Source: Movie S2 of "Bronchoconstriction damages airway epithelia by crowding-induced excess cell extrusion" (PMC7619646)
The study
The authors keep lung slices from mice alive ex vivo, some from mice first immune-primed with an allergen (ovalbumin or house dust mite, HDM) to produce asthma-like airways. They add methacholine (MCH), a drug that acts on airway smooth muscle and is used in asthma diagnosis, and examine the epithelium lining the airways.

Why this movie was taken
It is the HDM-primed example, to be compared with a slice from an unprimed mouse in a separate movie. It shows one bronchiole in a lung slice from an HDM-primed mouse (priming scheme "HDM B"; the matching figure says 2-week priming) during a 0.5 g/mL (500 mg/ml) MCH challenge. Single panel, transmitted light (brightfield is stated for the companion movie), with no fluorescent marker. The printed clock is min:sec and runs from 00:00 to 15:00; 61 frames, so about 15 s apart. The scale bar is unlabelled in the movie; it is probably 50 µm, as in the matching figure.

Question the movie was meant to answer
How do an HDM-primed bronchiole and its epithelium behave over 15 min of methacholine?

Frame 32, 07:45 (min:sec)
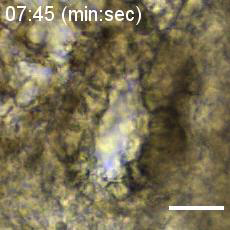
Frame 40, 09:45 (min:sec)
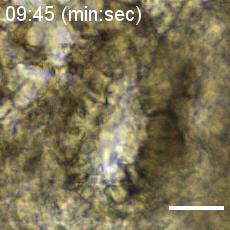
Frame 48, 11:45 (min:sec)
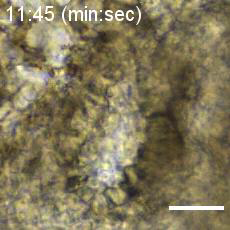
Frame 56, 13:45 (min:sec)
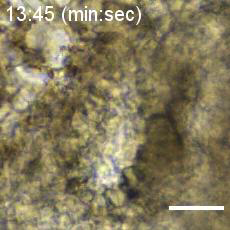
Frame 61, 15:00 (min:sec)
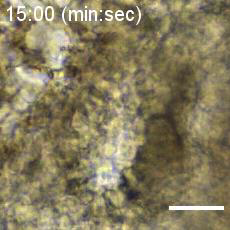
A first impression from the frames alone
The lumen fills far more than the narrowing of its outline would predict. Seen: after 07:45 the outline barely narrows (about 45 to 43 µm if the bar is 50 µm). The clear channel still goes from about 23 µm to a broken seam of 5–7 µm. Inference: treating the profile as an ellipse, 115 x 65 to about 92 x 43 µm shortens the perimeter by only about a quarter. A volume-conserving lining would then heighten by roughly a third, which seems too little to fill the outline from both sides. Extra material may come from buckled folds or wall above and below the plane, from expanding mucus, from swollen cells or from shed cells. The obstruction could then partly outlast or exceed muscle shortening. Projection of a sloping wall is the main ordinary explanation.

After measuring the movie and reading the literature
Airway fills in while its outline holds
In one drug-constricted mouse airway the clear opening disappears while the bright outline shrinks little, and this is best read as a slanted wall coming into view plus ordinary thickening of the squeezed lining, although loosened lining cells in the opening cannot be ruled out.

An airway in a lung slice is a tube seen through thick tissue. When its muscle contracts, the lining has less room and must grow taller, fold or shed cells. The first reader saw that after 07:45 this outline barely narrows while the clear channel vanishes, and suggested extra material.

What cannot be settled comes first: there is no depth stack or stain, and the muscle ring could not be tracked. Causes are inferred.

Seen: in this one airway the bright profile changes little after frame 31 (2714 to 2617 µm2), while the largest clear patch falls from 1275 to 119 µm2. Steadiness depends on where the outline is drawn: flat at one of three thresholds, 18-24% narrower at two. Edges move inward as a V, and a tracked lumen contour loses about 20% more area by frame 56. Yet 80-92% of the clear area lost after frame 32 lies inside that contour: it is filled in place.

Most of this looks like wall coming into view. The upper lumen is already mottled in frame 1, and fine relative to coarse texture rises fivefold there. Blurred blobs persist as they sharpen: 10 of 10 frame pairs match above the null if a small shift is allowed, though only 4 of 10 without one. Focus is uneven and brightness scaling changes. In S3 a cell mosaic appears over an outline that does not shrink, though its background sharpens too.

The volume argument is weak. The reader's starting ellipse lies close to the lumen edge, leaving out the lining, which I estimate at 3500 µm2 (1700-4500) against 3107 for the final ellipse. Added volume is not needed, but a thin lining would leave a channel: 19.5 µm for 8 µm cells placed inside the reader's ellipse.

Against my reading, in-place filling also fits loosened cells. Supplementary Fig. S2A,B shows cells inside the muscle ring in 2 of 2 fixed primed airways after the same challenge. That is the paper's own finding. Labelled mucus in S12 did not fill a larger airway.

Of five other movies, S3 repeats the effect strongly, unprimed S1 weakly, and S4, S6 and S12 not at all by eye.

The nearest paper is the source: lumen area falls and cell height averages 196 ± 11%. Main-figure images were unavailable. Projection plus ordinary closure, about 75%; shed or detached lining as main cause, 15%; added volume, about 5%.

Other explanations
Extruded cells or detached, buckled lining: about 35% as a contributor, 15% as the main cause. For: Fig. S2A,B, 2 of 2 HDM-primed airways fixed 15 min after methacholine, have cells within the muscle ring and in B a sheet lifted off it; extrusions in S1 and S4; detachment in S6; scalloped edges here. Against: no gap beneath the lining or free cells were resolved in this movie. It redistributes material rather than adding volume, and the source paper already reports it.
Expanding mucus: about 5%. Against: S12 loses label without filling (1 movie), but it is a larger airway; this movie is unstained, so untested here.
Cell swelling at the very high drug concentration: about 5%; inference, untested.
Pure focus or display artefact with no extra closure: about 5%. For: uneven focus and changing brightness. Against: inward V-shaped motion.

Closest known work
PMC7619646 (opened, passages and Fig. S2): nearest; same experiment, lumen area loss, near-doubled cell height, extrusion. What it lacks is the lumen-versus-outline budget, and that comparison does not hold up here, so nothing new is left.
PMC7776576 (opened, passages): review; squeezed, buckled lining, and cites mouse airway closure by thickened mucosa rather than more muscle shortening. Same principle, different preparation.
PMC5452755 (opened, passages): inner-wall folding model that narrows the lumen within a rigid outer layer; driven by growth, not acute contraction.
PMC4989902 (opened, passages): strain maps in methacholine-treated mouse slices; no lining volume.
PMC7960642 (opened, passages): slice model with axial deformation and thickening at the inner radius; its radial deformation is uniform through depth, so it does not itself predict wall tilt; no epithelium.
PMC10418241 (preprint): not in the open collection.

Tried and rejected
Optical-flow outer rings as a muscle measure: rejected, they grew 7-9% by frame 8. S1 whole-profile clear area: rejected as a clean control because red arrowheads add texture; on the arrow-free side the smooth fraction falls only 0.95 to 0.89 (loose cut) or 0.78 to 0.58 (strict cut). Unshifted blob correlation as strict proof of in-place focusing: passed 4 of 10, so used only as support. The texture measure did detect an obvious positive, S3. Two runs failed on code errors.

